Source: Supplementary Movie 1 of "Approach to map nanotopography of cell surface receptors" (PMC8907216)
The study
The authors develop a workflow for mapping receptors on the complex surface of T cells in three dimensions by single-molecule localization microscopy. Cells that grow in suspension must first be held close to the glass, so the authors compare coverslip coatings, including poly-L-lysine (PLL, a positively charged polymer in common use) and glycine.

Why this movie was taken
It shows a living Jurkat cell (human T-cell line) landing on a PLL-coated coverslip at 37 °C. According to the methods, cells used for this contact imaging lacked their own CD4 and were transfected with the receptor CD4 fused to GFP. The single grey channel is CD4-GFP, imaged by TIRF, which excites only fluorescence very near the glass. The movie opens with a title card. One frame was taken per second and playback is sped up 15 times; the printed clock, apparently min:s, ends at 20:05. Scale bar 5 µm. Photobleaching was corrected and brightness and contrast were adjusted.

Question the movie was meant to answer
What do the cell's contact with PLL-coated glass and the CD4-GFP signal there look like over time after landing?

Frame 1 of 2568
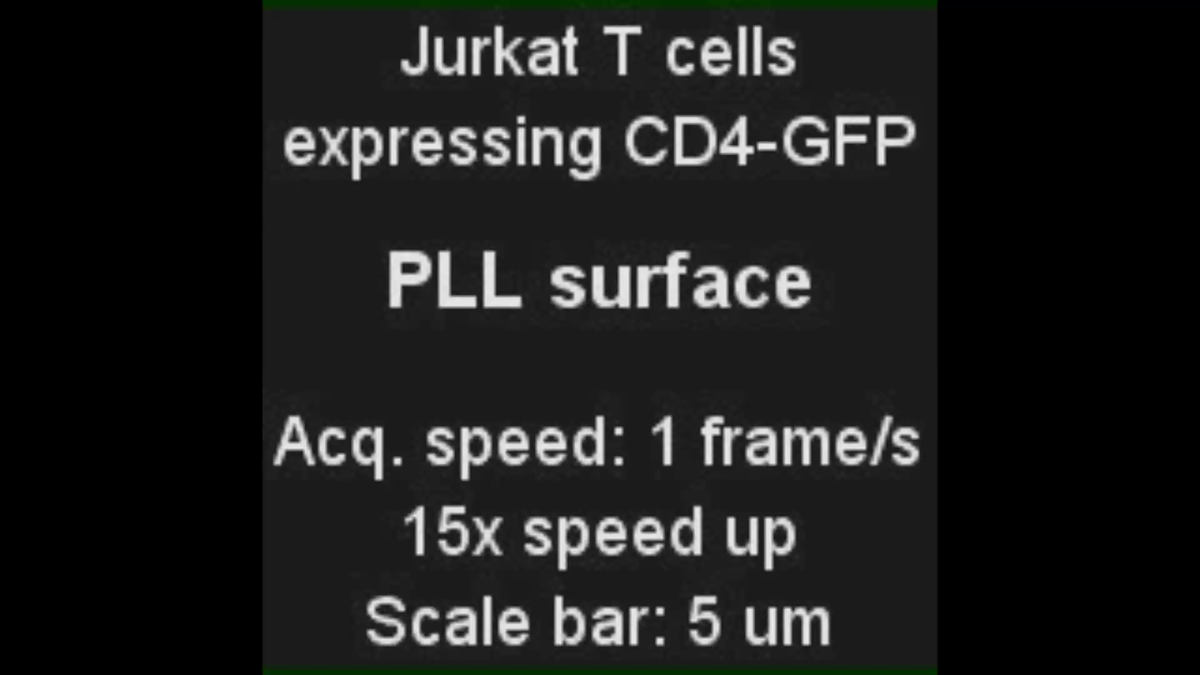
The system is a Jurkat T cell about to meet a glass surface it did not evolve to recognise. A T cell in suspension is roughly spherical, and its plasma membrane is folded over actin-supported microvilli and ridges, beneath a negatively charged coat of glycoproteins. CD4, a single-pass membrane receptor, normally binds MHC class II on antigen-presenting cells and brings the kinase Lck to the T-cell receptor. Here CD4-GFP also marks the membrane, because TIRF excites it only within roughly the last 100–200 nm above the glass. A brighter signal can therefore mean closer membrane, more receptor per area, or both.

PLL offers positive charges rather than a specific ligand, so the first attachment should be electrostatic, probably through protruding microvillar tips. The experiment asks whether the cell then stays perched on those tips or flattens and spreads, which would distort the surface topography the authors want to map. In other work PLL is described as partly immobilising T-cell receptors and possibly perturbing the resting state (PMC8322097), so an active, actin-driven response is possible too.

No cell is visible yet: this frame is the title card, naming CD4-GFP, the PLL surface and one frame per second, so the cell's starting state remains unknown.

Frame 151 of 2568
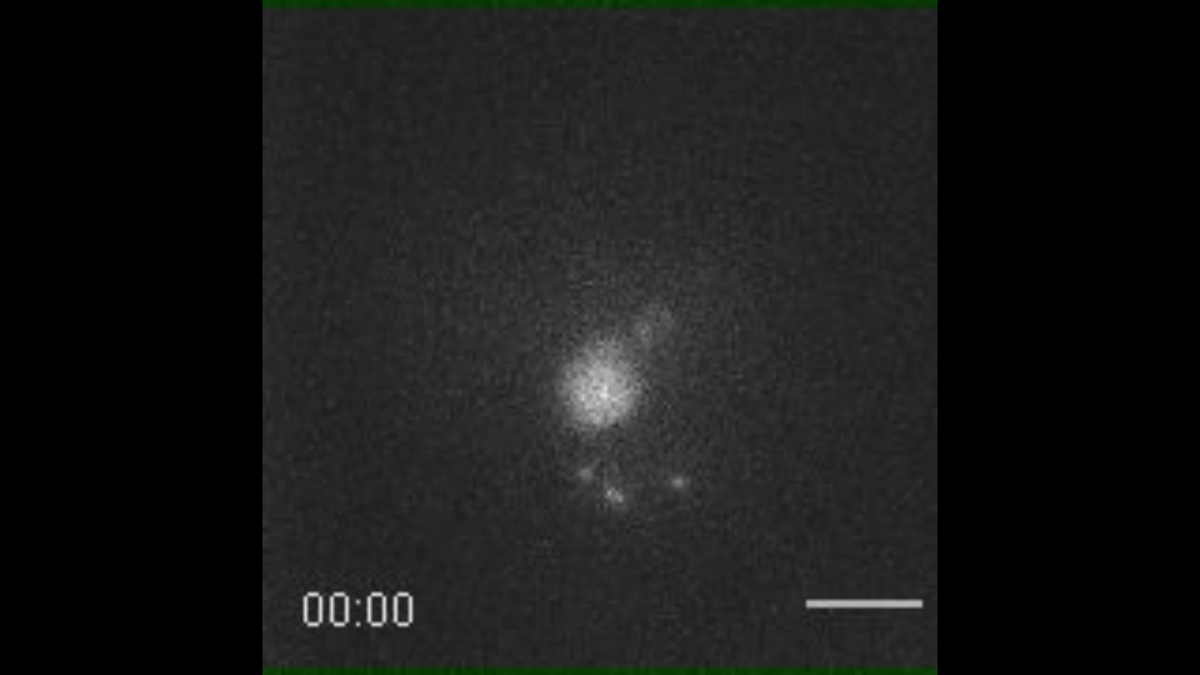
The T cell has just reached the glass and brings only a small part of its surface within range. At 00:00, CD4-GFP lights one rounded patch about 3.5 µm wide, with a fainter extension beside it and three sub-micrometre spots a few micrometres away. Jurkat cells are typically 10–12 µm across, so most of this cell probably still hangs above the evanescent field.

The patch has a soft edge, as expected where a rounded or bulging membrane curves away from the glass, so it may be near the surface rather than fully bound. The separate spots are probably tips of microvilli or small ridges touching down ahead of the membrane between them, where negatively charged surface glycoproteins could meet PLL. Local CD4 clusters, or vesicles just under the membrane, could look the same in one frame. If the spots are footholds, they should persist and the dark gaps between them should fill as more membrane is drawn down.

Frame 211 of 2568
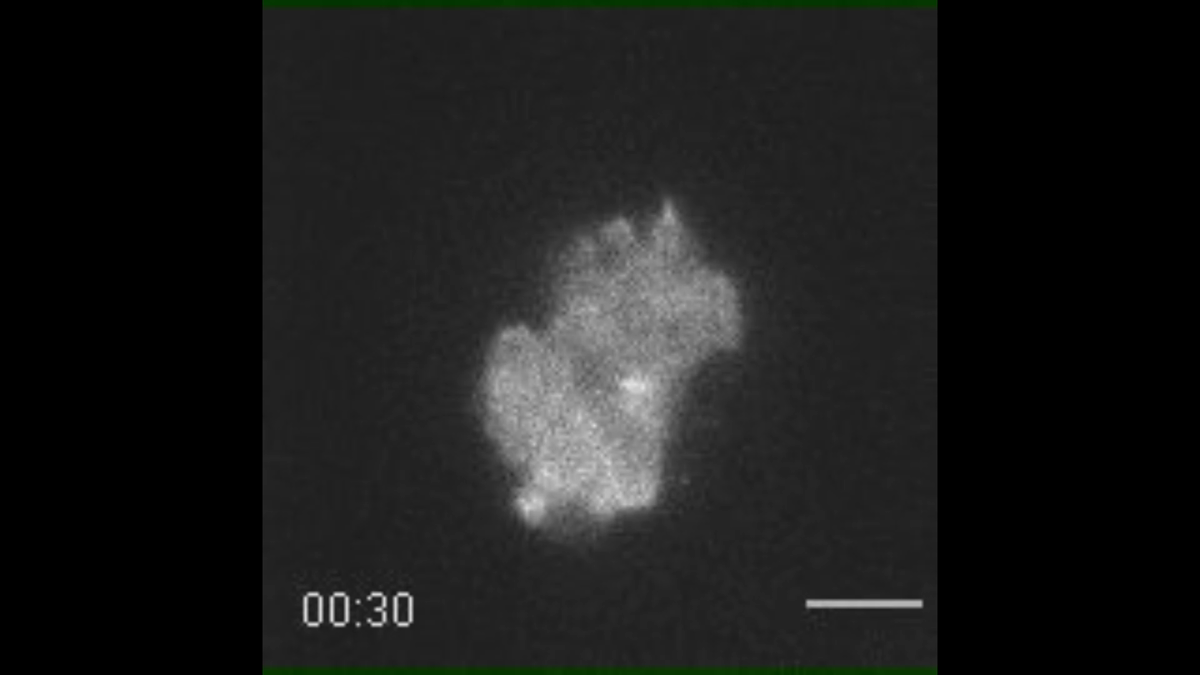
The T cell does not stay perched on its tips: within 30 s its underside collapses onto the PLL into one contact roughly 14 µm long and 8–10 µm wide. Contact grows in patches. A second rounded bulge comes near the glass by 00:05, so the earlier "extension" was probably its first glimpse. From about 00:15 the soft outlines sharpen, suggesting membrane pressed tightly down, and the patches then merge.

Two of the small spots hold position until the contact covers them, fitting footholds, but the third stays faint outside and most contact grows from the broad bulges. New lobes several micrometres wide appear within 5 s, faster than the roughly 0.1 µm/s or less typical of actin-driven T-cell spreading. Electrostatic zippering of slack, folded membrane is therefore likely, perhaps aided by blebbing.

CD4-GFP is now fairly even, with a dim diagonal band, probably membrane held higher, and one bright focus where patches met, possibly a trapped fold.

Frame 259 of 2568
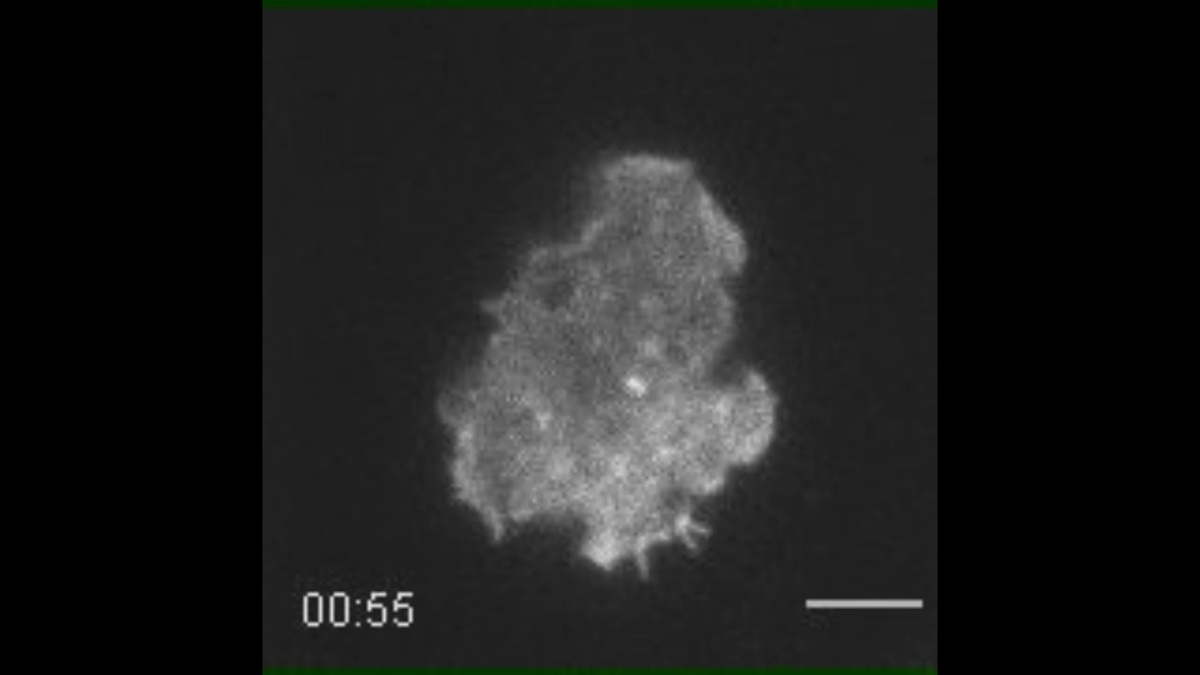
The T cell is still drawing more of its surface onto the PLL, and now thin protrusions lead the way. Its contact grows to about 18 by 14 µm by 00:55, wider than a typical suspended Jurkat cell, so it must be unfolding membrane reserves and flattening.

By 00:37 narrow fingers extend from one end and an isolated spot lies off the flank. The spot joins the contact by 00:42 and widens into a lobe several micrometres across, while membrane fills between the fingers and passes their tips by 00:50. This strengthens the foothold idea: microvilli or filopodia bind first, then neighbouring membrane zips down. That end advances roughly 3 µm in 5 s, but only about 1 µm in the next 5 s, so actin could now contribute more. Rim brightening may reflect thin, double-layered membrane.

The bright CD4-GFP focus stays put, consistent with a trapped fold. The whole contact blurs at 00:35 and resharpens, so focus may also explain the earlier sharpening I attributed to tighter adhesion.

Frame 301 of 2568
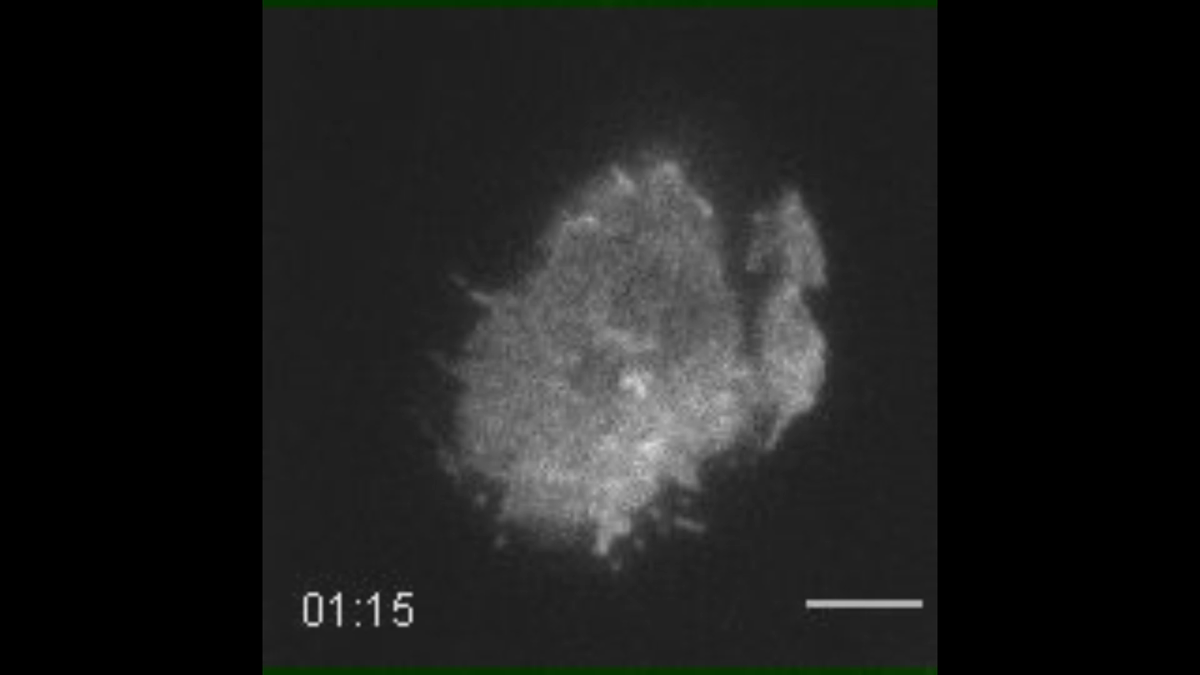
The T cell no longer simply collapses onto the PLL: it releases contact at some edges while extending others. The end that had just swept past its fingers advances about 1 µm more by 01:00, then fades to a haze beyond a jagged, bright-edged margin by 01:10. The haze suggests membrane lifting out of TIRF range rather than vanishing. Passive zippering alone does not explain this release, so actin protrusion and cortical tension are probably now involved.

Along one flank, the bright rims of two lobes move out roughly 2–3 µm in 20 s, a speed compatible with actin-driven protrusion. A dark cleft opens behind them, and by 01:15 they nearly meet as a strip. The cell is probably continuous above the cleft, with membrane arched beyond TIRF range. Lamellipodia landing at their tips could do this, as could blebs.

On the other flank and at the opposite end, thin fibres and spots remain beyond the main contact. Some look like retraction fibres, so fingers can mark lost contact as well as first footholds. The central CD4-GFP focus persists beside a new streak, possibly another fold.

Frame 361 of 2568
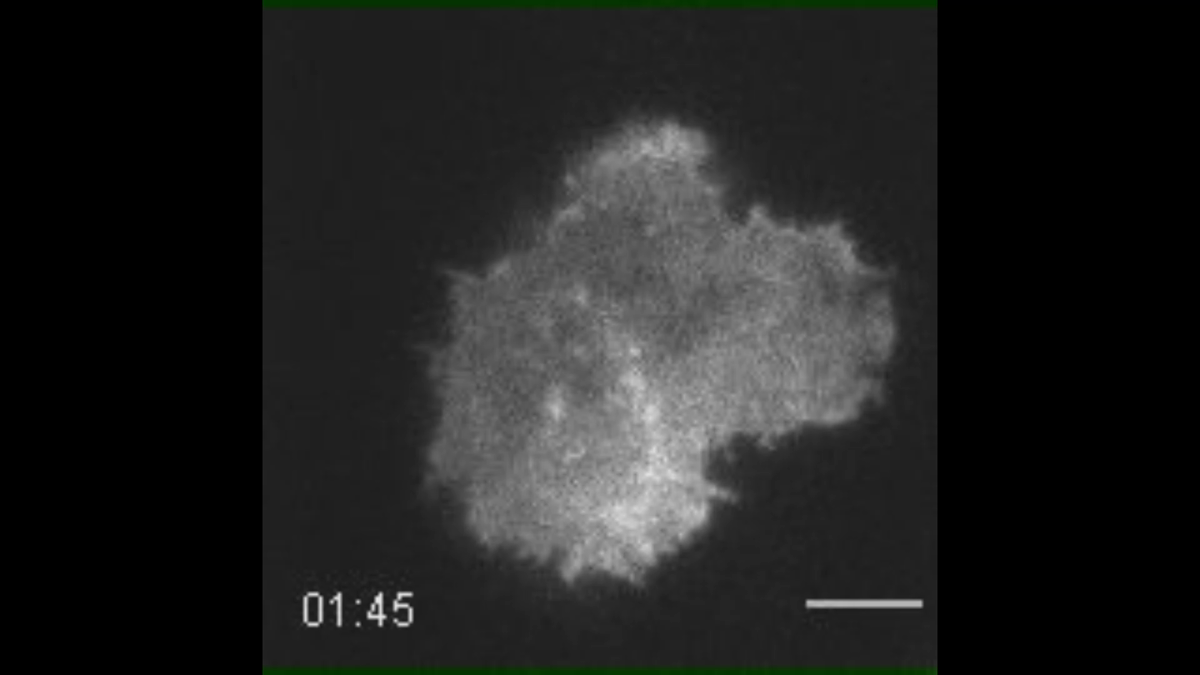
The T cell has returned to net spreading, widening its lobed contact to roughly 20 by 20 µm, and the earlier withdrawal proves temporary: the end that had pulled back advances nearly 2 µm. The flank with the cleft moves fastest, about 3 µm in 30 s, or 0.1 µm/s, a pace that fits actin polymerisation pushing a lamellipodium, though no actin is labelled. Contact area grows from about 190 to 260 µm².

The cleft closes by about 01:35, which supports the idea that membrane arched above it. A smaller dark pocket then appears behind a bright rim on the same lobe and has largely filled by 01:45. The cell thus seems to repeat a cycle: its leading rim touches down ahead, then the membrane behind settles onto the PLL.

Two fibres between the lobes hold position while the edge advances over one and part of the other, so even if they began as retraction fibres, they are now re-covered.

The central CD4-GFP focus becomes part of a beaded streak, more like folds or ruffles than one trapped point, although vesicles remain possible.

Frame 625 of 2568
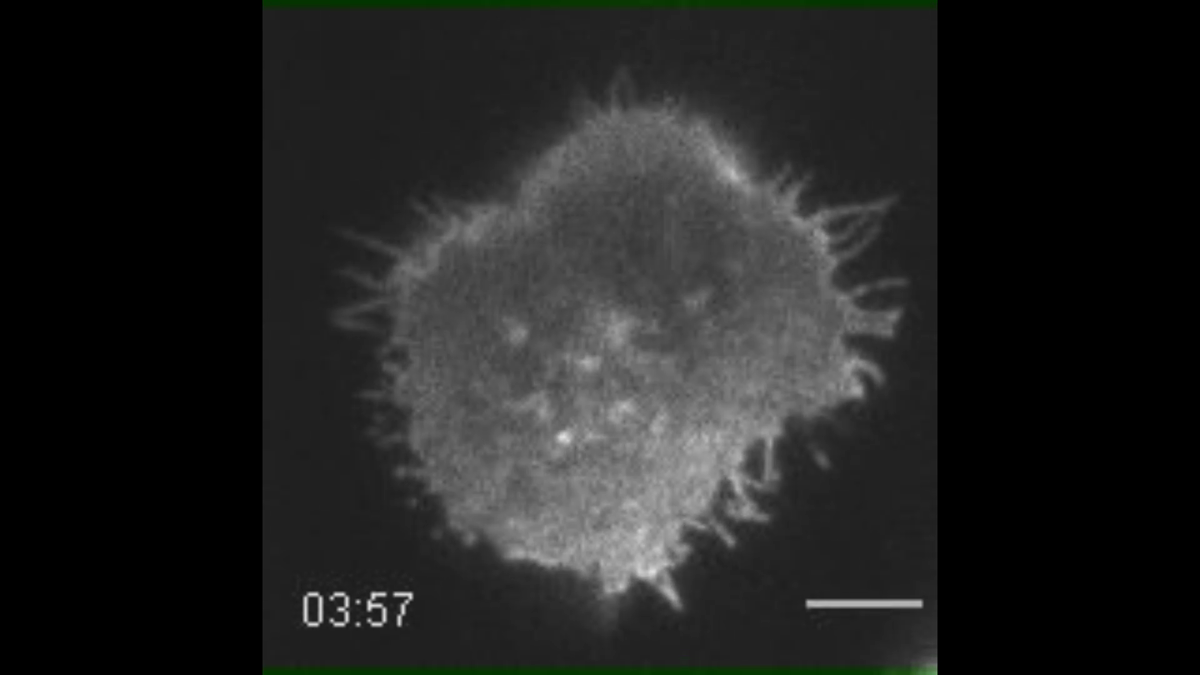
The T cell's spreading slows to a plateau: its contact area grows only about 10% more, mostly by 02:50, and the notches between lobes begin to fill, giving a rounder outline. In other work, spreading slows as membrane reserves run down and cortical tension rises, a likely explanation here.

The fast lobe overshoots. By 02:07 it has withdrawn about 2–3 µm, leaving fibres that reach back roughly to its old edge. These are retraction fibres, membrane tethers held where PLL keeps its grip, and many persist to 03:57. Other edges still gain. The flank opposite advances about 2 µm by 02:30, then stalls, and the end that had earlier pulled back pushes out a smooth, rounded lobe about 1.5 µm further by 02:27, probably a lamellipodium or bleb. Fibres on the stalled flank later reach 2–3 µm onto glass the main contact had not visibly covered, so those are more likely filopodia.

The beaded CD4-GFP streak breaks up, and by 03:12 and 03:57 scattered central spots appear in differing arrangements. That weakens the fixed-fold reading and favours vesicles near the membrane or remodelling ruffles, though focus shifts also affect which spots are visible.

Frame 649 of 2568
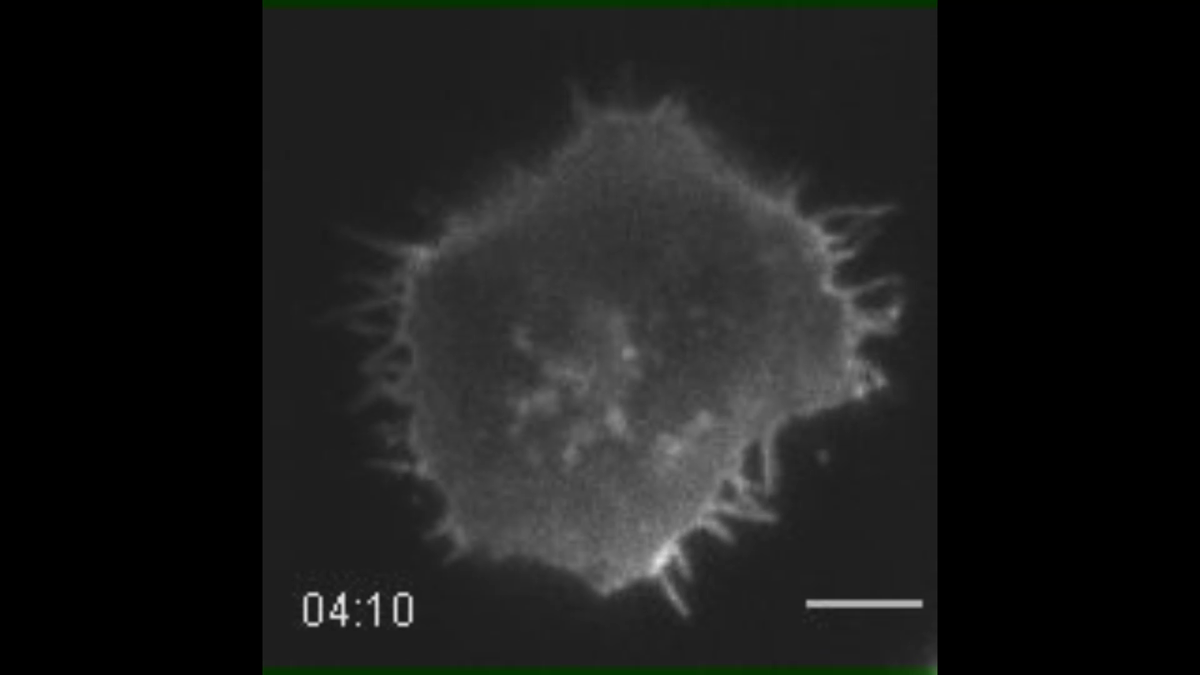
The T cell keeps its footprint near 20 µm while its CD4-GFP pattern changes abruptly. Between 03:57 and 04:02 the interior continues to dim, completing a fall of about half within roughly 10 s, so the rim and a group of central spots stand out. The fibres blur at 04:00 but are clear again by 04:05 and the interior stays dim, so this is more than a moment's defocus. A lasting change in optical depth is the likeliest cause, because the outermost signal barely moves. Partial lifting of the central membrane remains possible.

From 04:02 to 04:10 most of the margin moves less than about 0.3 µm; only one short stretch draws in by about 0.7 µm. Edges between fibre-bearing corners look straight or slightly bowed inward. In other adherent cells, this shape arises when cortical tension draws slack edge inward between fixed attachments, possibly the case here, although a view higher on the cell could show the body's outline rather than the contact edge. Most longer fibres keep their positions, consistent with PLL holding them.

Central CD4-GFP structures change from blurred patches to compact spots and then a looser cluster within seconds. Mobile vesicles, tubular endosomes or ruffles could do this, but so could the changing focus.

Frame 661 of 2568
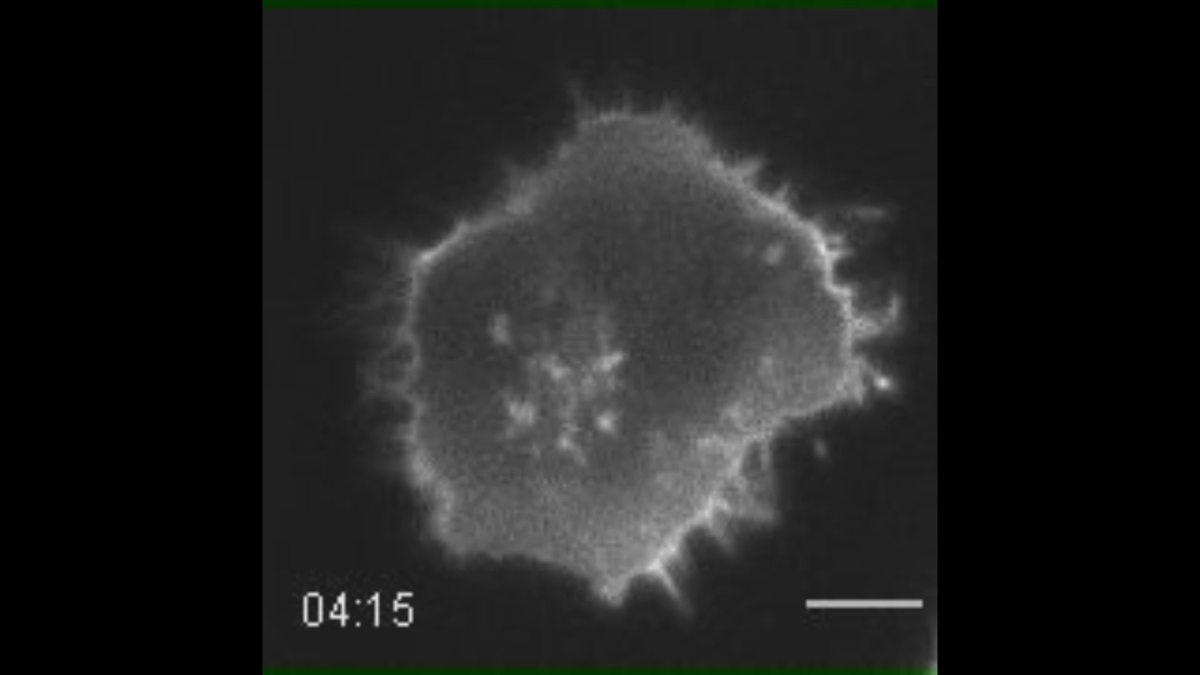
The T cell keeps its footprint over these 5 s. The outline and most corners hold to within about 0.5 µm, so retraction has paused or is too slow to resolve, and tension and adhesion seem roughly balanced.

At 04:12 the fibres are crisp and the central CD4-GFP spots blurred; by 04:15 the spots and rim sharpen while many fibres fade together. A small upward shift of focus explains this better than the cell releasing its tethers all at once. The shift also helps place the structures: the fibres lie along the PLL, whereas the spots probably sit slightly above it, as endosomes or other vesicles would. Ruffled membrane raised off the glass still fits too.

About five spots remain grouped within roughly 5 µm, close to their 04:10 positions. They could be a recycling compartment near the centrosome, but nothing here marks either.

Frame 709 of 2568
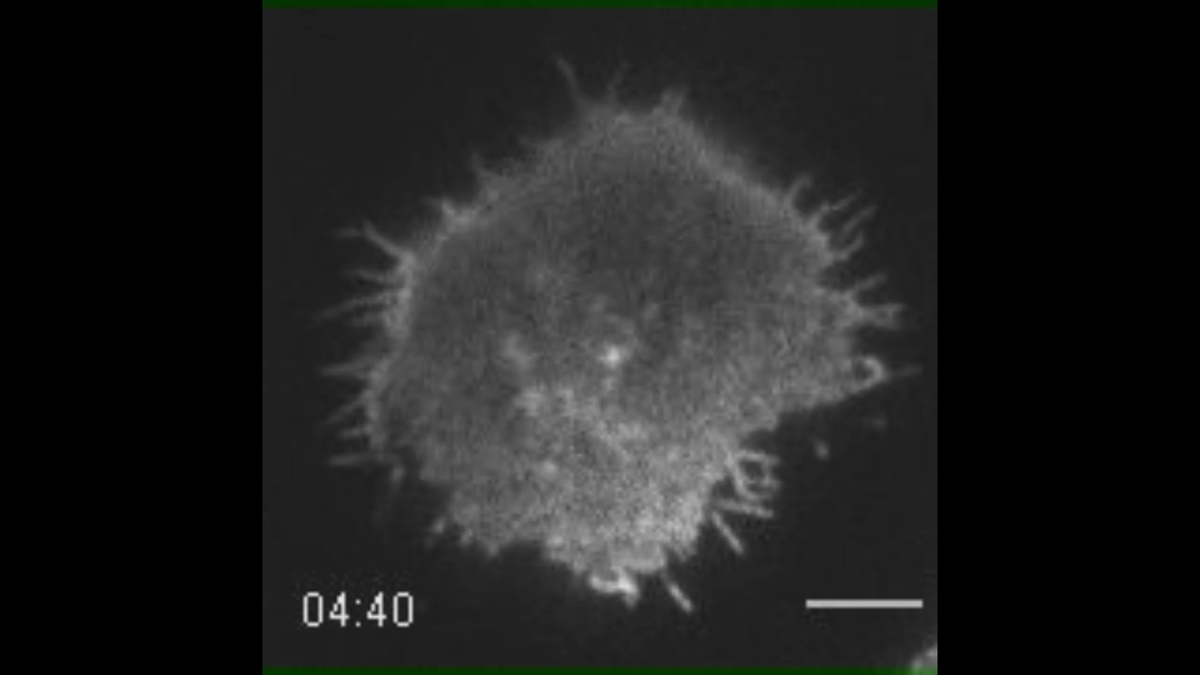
The T cell is still remodelling its edge. At one corner of the footprint, a patch inside the rim brightens at 04:17, a rounded bulge touches down by 04:20, and it broadens into a ragged lobe about 2–3 µm beyond the old edge by 04:27. This is roughly 0.2 µm/s, fast enough to suggest a bleb or an overhanging lamellipodium settling onto PLL, rather than actin growth along the glass alone. By 04:30 the lobe's tip has faded to a haze, as if lifting off again, leaving a short fibre and, by 04:40, small spots outside a notch, while the neighbouring flank keeps about 1.5–2 µm of new ground. Protrusion and tension therefore balance locally, and new contact is not always kept.

Fibres elsewhere hold position and are sharp again. One now appears separated from the margin, fitting a tether whose base has lifted or broken. Central CD4-GFP spots rearrange and fade while fibres are often crisp, which allows real vesicle or ruffle movement; one spot barely moves. The interior now nearly matches the rim, but correction and contrast adjustment prevent reading this as closer membrane.

